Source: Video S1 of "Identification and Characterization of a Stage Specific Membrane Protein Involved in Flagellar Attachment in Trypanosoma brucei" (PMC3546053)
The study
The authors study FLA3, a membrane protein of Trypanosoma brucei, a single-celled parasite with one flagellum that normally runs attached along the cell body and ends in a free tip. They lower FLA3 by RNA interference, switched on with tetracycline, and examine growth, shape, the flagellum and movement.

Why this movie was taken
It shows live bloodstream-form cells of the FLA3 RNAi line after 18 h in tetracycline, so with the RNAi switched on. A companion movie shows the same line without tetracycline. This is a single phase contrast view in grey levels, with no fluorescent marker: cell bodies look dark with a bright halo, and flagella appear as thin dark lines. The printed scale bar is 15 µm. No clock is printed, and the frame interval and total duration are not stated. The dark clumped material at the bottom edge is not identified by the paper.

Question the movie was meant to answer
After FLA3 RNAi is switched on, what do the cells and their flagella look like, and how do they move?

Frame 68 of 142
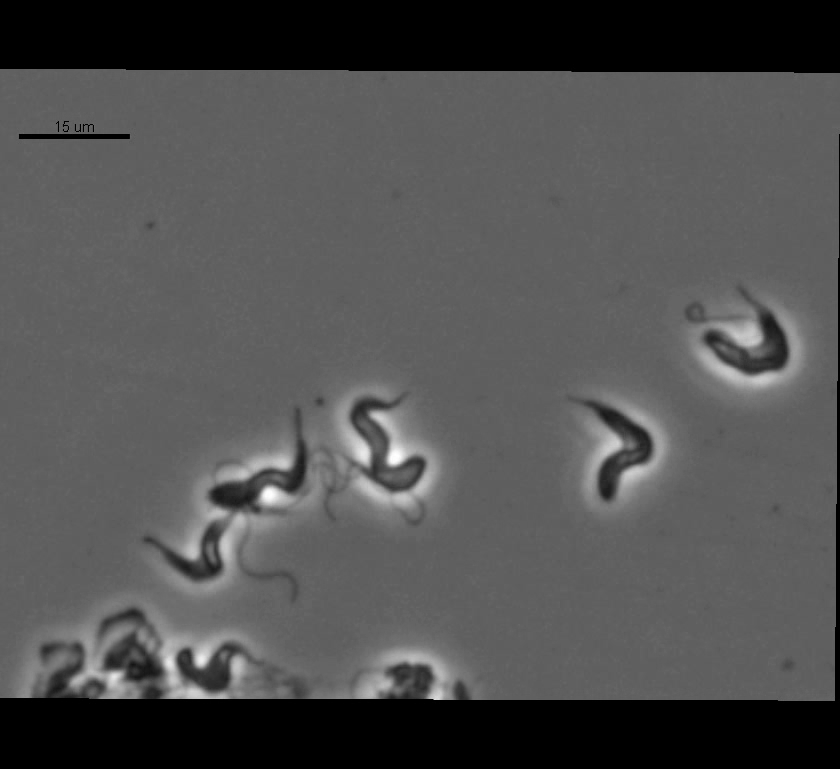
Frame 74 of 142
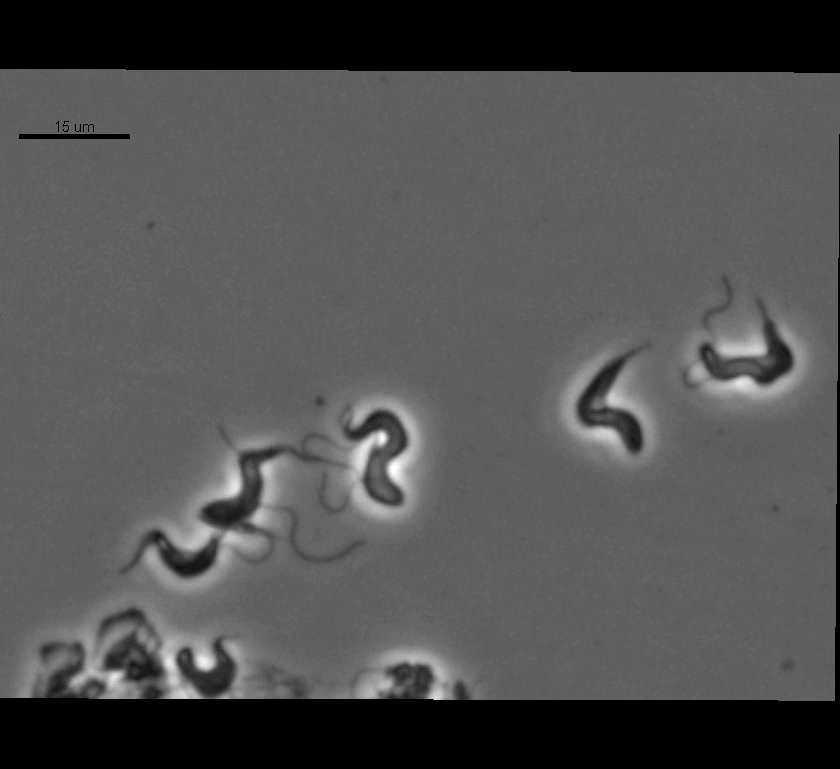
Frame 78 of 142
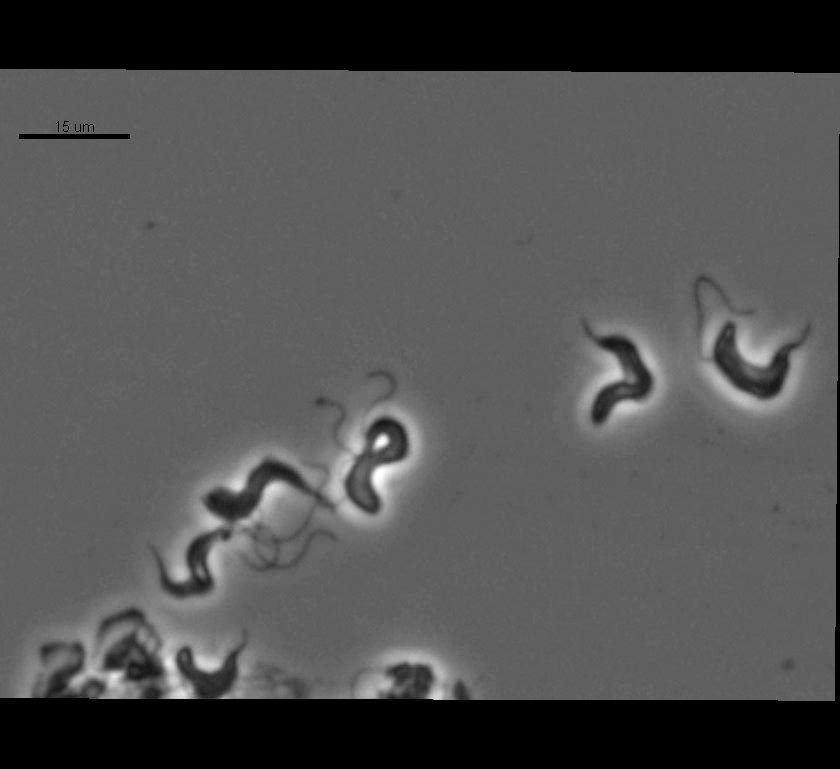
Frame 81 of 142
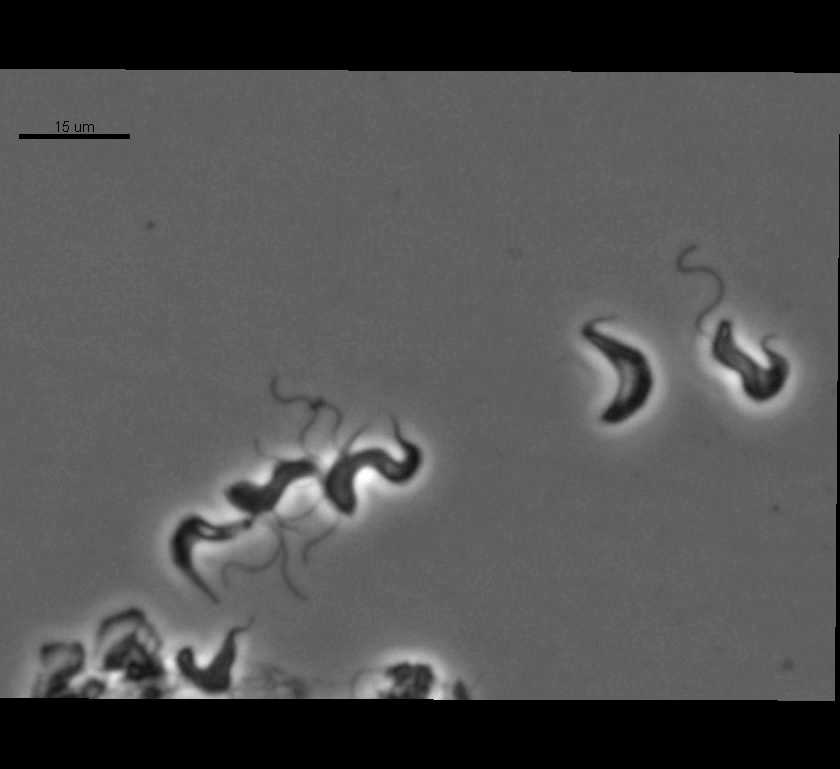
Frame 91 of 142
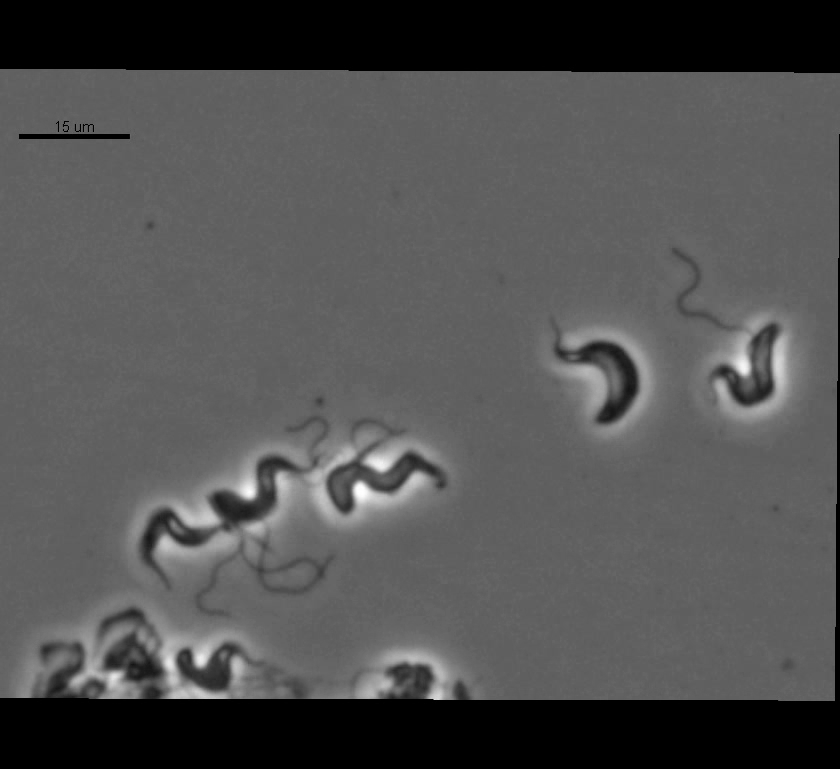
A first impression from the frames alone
One cell probably carries an attached flagellum and a fully detached one. Seen: the anterior end and its fine tip bend independently of the long free flagellum, and both tips show together around frames 98-108 and 113-114. Inference: an older flagellum stays attached while one built after induction never attaches, so FLA3 would be needed to form adhesion more than to maintain it over this period. The movie shows neither flagellum age nor the attachment itself.

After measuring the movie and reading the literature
One attached and one loose flagellum per cell
In two of three separately lying trypanosomes with FLA3 switched down, long loose flagella wave beside a cell whose front end still ends in a short normal-looking tip, which the source paper already reports as loose new flagella beside an old attached one.

Not testable here: which flagellum is older, whether the front one is truly attached, and how much FLA3 remains on the old attachment zone. The movie has no marker for any of them.

Bloodstream trypanosomes normally have one flagellum bound along the body and ending in a short free tip at the front; a dividing cell builds a second beside it. The first reader saw, 18 h after FLA3 RNAi was switched on, one isolated cell with a long loose flagellum near the rear and a separate fine tip at the front, and inferred an old attached flagellum and a new one that never attached.

The observation holds. In the isolated cell both processes are clear in 14 of 15 frames shown from 62-92, 14 of 16 in 112-127 and 7 of 7 in 128-134, and from frame 1. By assisted tracing the loose one is 15-18 um in six frames and the tip about 4 um in three. They bend independently. Two of three separately outlined cells show the pattern (a check for the second); the third shows a tip only in 16 of 16 frames. A joined pair has both kinds of process but owners cannot be assigned. In the non-induced movie 0 of 8 scorable cells have a long loose flagellum.

Against this: automatic counts did not separate the cells from the controls, so the numbers rest on unblinded scoring by eye. In frames 44-64 looping could hide a second loose flagellum.

The interpretation goes further than the movie. The paper supplies the missing parts on fixed cells: the defect appeared restricted to the new flagellum while the existing one stayed attached; electron micrographs at 12 and 18 h mark both on one cell; one FAZ1 line remains with the attached flagellum. One part needs correcting: new flagella were frequently attached first and came loose during growth, and in many cases never attached. Persistence of the old attachment does not show that FLA3 is unneeded for maintenance, since old protein may stay in place; the authors suggest no exchange and say 'at least initially'.

The asymmetry is also known for other proteins: KIN-E RNAi in bloodstream cells, and a recent paper states it for FAZ proteins with a stable existing zone.

So the feature is real, and the source paper describes, illustrates and interprets it in the same way. What is left is a live single-cell description, not new biology.

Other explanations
These are judgements, not computed values.
(1) One axoneme only, the front point being bare cell body: about 5%. Against: thin process of about 4 um that bends on its own, like the tips of control cells. Not ruled out by phase contrast.
(2) Old flagellum loose and new one attached: about 3%. Against: the paper's text and the FAZ1 line on the attached flagellum. The movie cannot tell age.
(3) Loose flagellum belonging to another cell or debris: about 2%. Against: it stays at the rear of this isolated cell from first to last frames and keeps beating.
Variants within the best explanation, not rivals to it: a second loose flagellum in the isolated cell (hint in frames 44-64); attachment first and loss later rather than never attaching; stable leftover FLA3 in the old zone rather than no role in maintenance. None can be separated here.

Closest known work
PMC3546053 (the source; opened): nearest. Same observation and same inference, with fixed-cell evidence. Left as new: only a frame-by-frame description and lengths for one live cell; no new biology. PMC10551704 (opened): KIN-E RNAi in bloodstream forms; new flagella detach while old ones stay attached, with FAZ stain, TEM and video; different protein. PMC12831198 (opened): states that after knockdown of FAZ proteins the old flagellum stays attached and only the new one detaches, because the existing FAZ is stable. PMC4541047 (opened): FLAM3 RNAi in bloodstream forms gives about 70% cells with a detached flagellum at 24 h; suggests FLAM3 is still added after initial assembly, so not every component need be fixed.

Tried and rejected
Automatic counting of thin processes failed twice. The first version took the body rim for a flagellum and gave one process of about 50 um in nearly every frame, for both the isolated and the tip-only cell. The second broke flagella into pieces and its tracks drifted; it found two or more pieces in 115 of 142 frames of the isolated cell but also in 19 of 39 tracked frames of the tip-only cell and in 30 of 110, 31 of 119 and 49 of 107 frames of three control tracks, and it put the longest piece over 8 um in 14% of frames of the isolated cell against 38% of one control track. These go against, or at least do not support, the reading as a measurement; overlays show fragmented masks, so the counts rest on eye and assisted tracing instead. A check returned no output. Beat frequency not measured: Video S1 has no clock. Scoring was by one reader, not blinded to condition.

